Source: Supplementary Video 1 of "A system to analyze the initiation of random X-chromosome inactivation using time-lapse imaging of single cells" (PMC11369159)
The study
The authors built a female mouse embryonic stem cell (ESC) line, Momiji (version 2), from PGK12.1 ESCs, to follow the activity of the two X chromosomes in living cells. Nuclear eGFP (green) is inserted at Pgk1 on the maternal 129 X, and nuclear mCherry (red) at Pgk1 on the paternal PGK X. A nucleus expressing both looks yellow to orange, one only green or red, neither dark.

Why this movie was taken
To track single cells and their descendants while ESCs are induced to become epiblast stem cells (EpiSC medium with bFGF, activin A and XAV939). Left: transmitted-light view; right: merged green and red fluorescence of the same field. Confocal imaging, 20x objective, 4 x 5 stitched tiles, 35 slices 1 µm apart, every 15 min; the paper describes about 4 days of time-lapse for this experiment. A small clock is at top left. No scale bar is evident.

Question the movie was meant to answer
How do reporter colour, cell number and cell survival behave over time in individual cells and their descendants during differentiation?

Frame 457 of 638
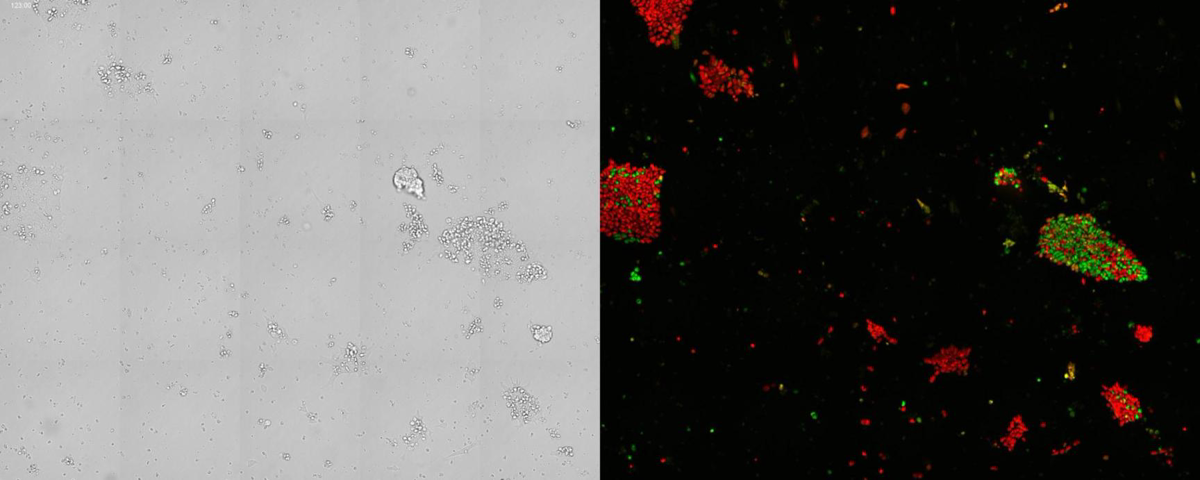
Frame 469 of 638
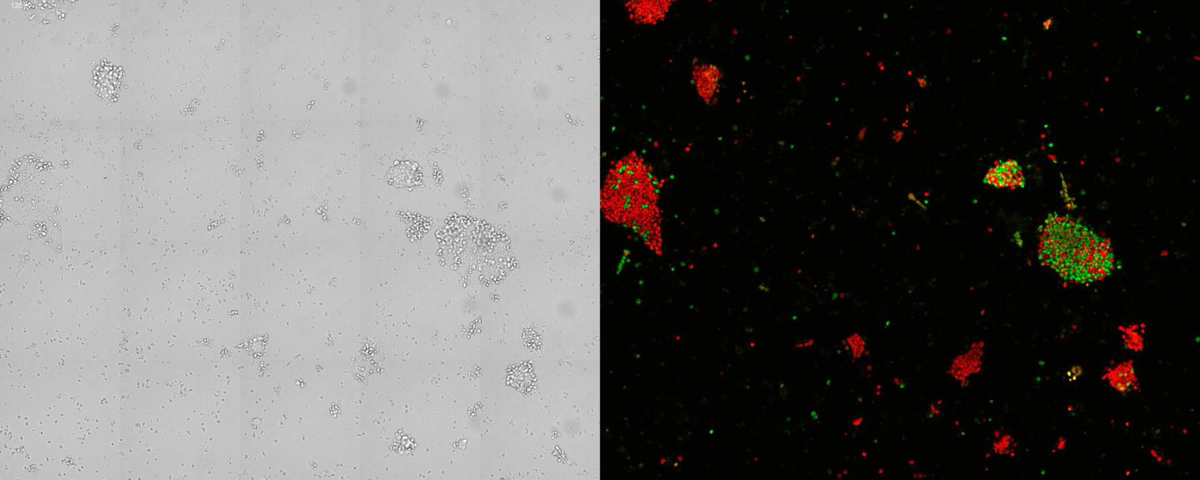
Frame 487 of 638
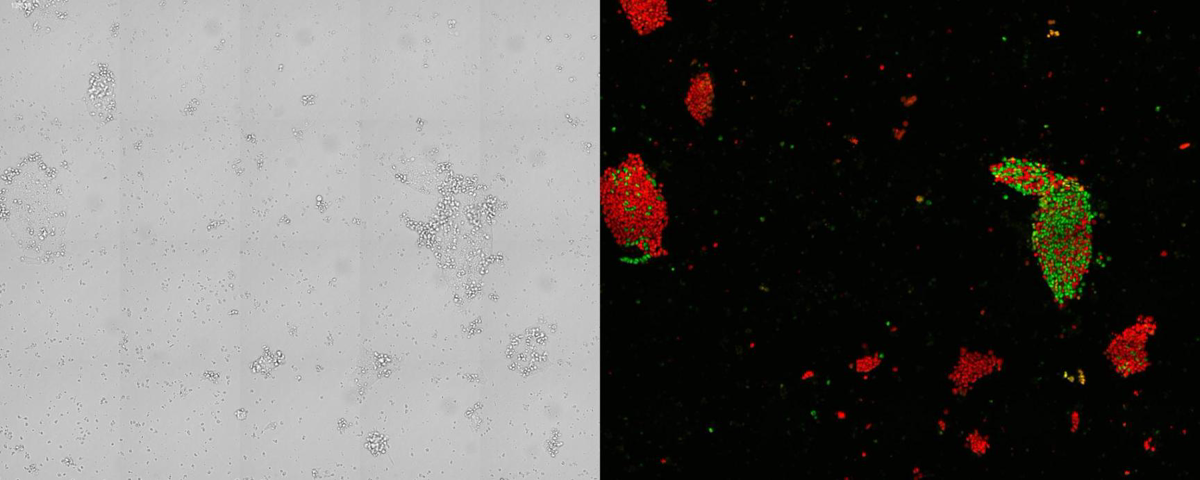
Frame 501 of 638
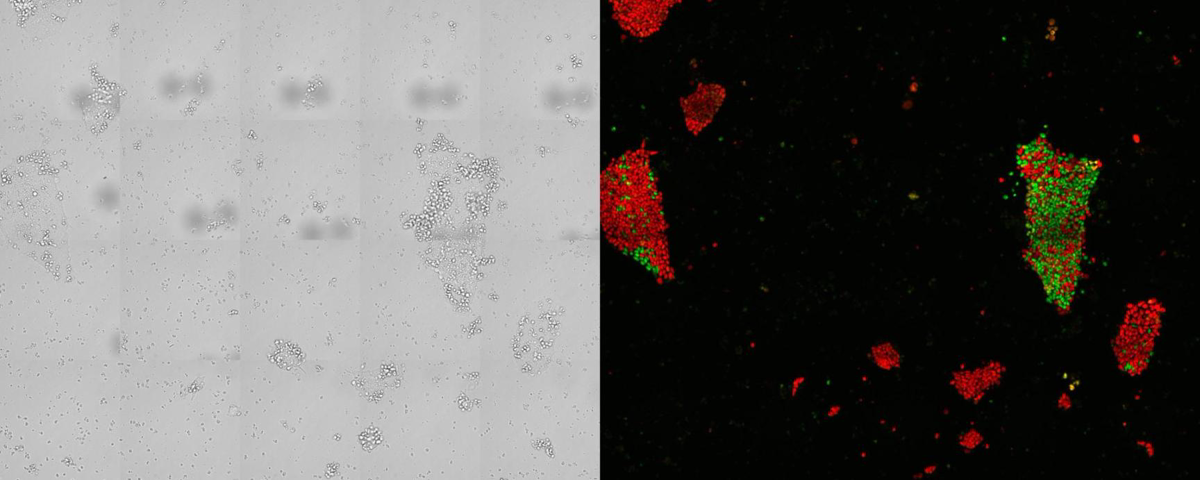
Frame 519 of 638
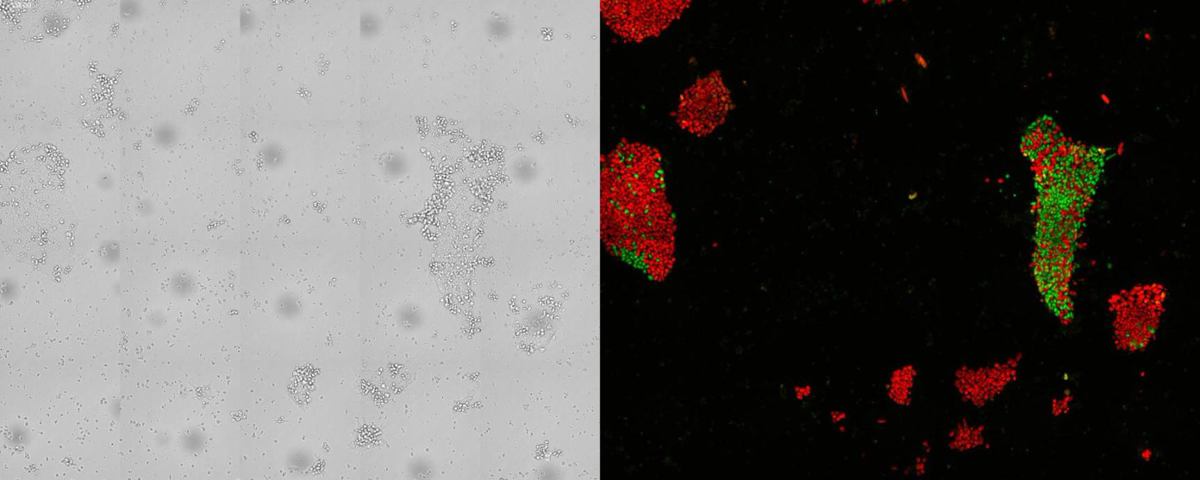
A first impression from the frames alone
Floating cells sample both X states more evenly than the attached colonies do. Seen: most attached colonies are almost all mCherry, yet the loose cells that resettle around frames 457-469 and 546-557 include many eGFP-only as well as mCherry-only cells, by eye far closer to balance. Inference: either the mCherry excess is local, coming from a few founders in this field, and the loose cells report a more balanced dish, or eGFP-only cells are shed more readily. The first weakens a strong Xce-type choice bias; the second means adhesion or survival selects on X state. The resettled cells act as an accidental dish-wide census.

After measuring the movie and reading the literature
Loose cells less red than most colonies
In two showers of loose cells after likely medium changes, about a quarter of the single-coloured cells (27 of 102 and 31 of 140) were green, more than in 7 of 8 and 8 of 9 attached colonies but still far from half and no clear departure from all the attached cells pooled.

Two tests that the first reader's explanation needs cannot be run here: no viability stain or sorted floating fraction exists, and there is no second movie or field. Origin and survival of the loose cells are therefore untested.

The showers are real. About ten new loose spots appear per sampled frame, but 66 and 98 at frames 457-459 and 145 at frame 543. Daily medium changes in the Methods are the likely trigger.

Single-coloured loose cells were 27 green of 102 and 31 of 140. That is greener than 7 of 8 and 8 of 9 colonies; only the central colony, about half green, exceeds them. But the loose cells are not close to balance: red exceeds green significantly at all 18 settings tried. Nor is there a firm difference from the attached population as a whole, 17% green. With colonies as the unit, that figure has an interval of about 1-38%. The loose estimate itself moves from 13% to 41% with the colour rule. An earlier pulse, at frame 349, shows no green excess: 6 of 31 loose against 12 of 53 attached.

The likeliest reading is ordinary. X choice happens in few cells, some branches die, and each surviving patch becomes clonally coloured; loose cells mix many patches. Colonies differ greatly, and loose-cell colour does not depend on which colony is nearest, although near-colony counts are small and stirring would erase a local source. The paper's lineage trees show single founders giving both colours, so sampling concerns later branches as well as founders. Its pooled flow shows more eGFP-only than mCherry-only cells at day 6 and a modest mCherry excess at day 9. Thus this field's red excess is weak evidence for a choice bias, and the paper already plots the dish-level answer. The loose cells do not match the day-6 ratio, so they are not a proven census.

Selective loss of green cells remains possible. By eye, one lineage tree (cell 1) ends with more red than green survivors, but the other two show no consistent bias. After settling, green spots were not lost faster: 8 of 34 against 26 of 126 red remained at frame 593 (p=0.81), and early in the first wave red disappeared faster.

Nearest paper opened is the source itself, PMC11369159; what remains new is only a loose-versus-attached count in one field. Viability staining and colour sorting of floating and attached fractions from several dishes would decide between mixing and selection.

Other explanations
1. Selective shedding or death of eGFP-only cells: about 18%. For: loose cells greener than most colonies; in Fig. S3A (cell 1), by eye, most green branches end in death or loss by the end while a larger red block remains (one lineage, not counted). Against: no robust excess over pooled attached cells; Fig. S3B-C does not show a consistent bias by eye; Fig. S4 shows more green than red in cell 3. After settling, green spots are not lost faster: kept to frame 593, 8/34 green and 26/126 red (p=0.81); to 497, 7/28 and 12/80 (p=0.26). At frames 465 and 471 RED disappears faster (24/80 vs 3/28 lost, p=0.046; 38/80 vs 6/28, p=0.024), though that set includes red cells already present.

2. All green loose cells from the central colony: about 7%. No proximity enrichment, but stirring could hide it.

3. No real difference beyond colony sampling noise and colour measurement (small spots, compressed video, crowded projected nuclei): about 15%. Supported by the wide colony-level interval and the 13-41% rule dependence; opposed by the survival of the contrast with non-central colonies at every setting of a check.

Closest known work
PMC11369159 (opened, nearest): same cells and movie; pooled flow, colony images and lineage trees. What is left: the colour count of loose versus attached cells in one late field.
PMC3789830 (opened, passages): Xce genotype biases choice in F1 mice, 129S1 carries Xce-a; secondary skewing by survival or proliferation is recognised. Mice, no detached cells.
PMC8964718 (opened, passages): Xmas dual-reporter mESCs followed by flow, dead cells excluded; natural about 3:1 bias in FVB x CAST F1 mESCs. No detached fraction.
PMC2680018: search hit only, not opened.
One search for detached cells by X state gave nothing relevant; a short search, not proof of absence.

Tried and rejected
Brightness thresholds 30-120, hue cuts 0.15-0.5; cuts of 0.15-0.2 leave 0-5 green loose spots and were set aside because they reject spots visibly green in the overlay. Clump weighting changed little. Distance to central and to red colonies: no dependence. Faster loss of settled green spots: not seen, early trend opposite. Excess of green in the earlier frame-349 pulse: not seen. Pixel-area ratios green/(green+red): loose 23% and 17%, colonies 13% and 14%. Viability by transmitted light: cannot be judged.

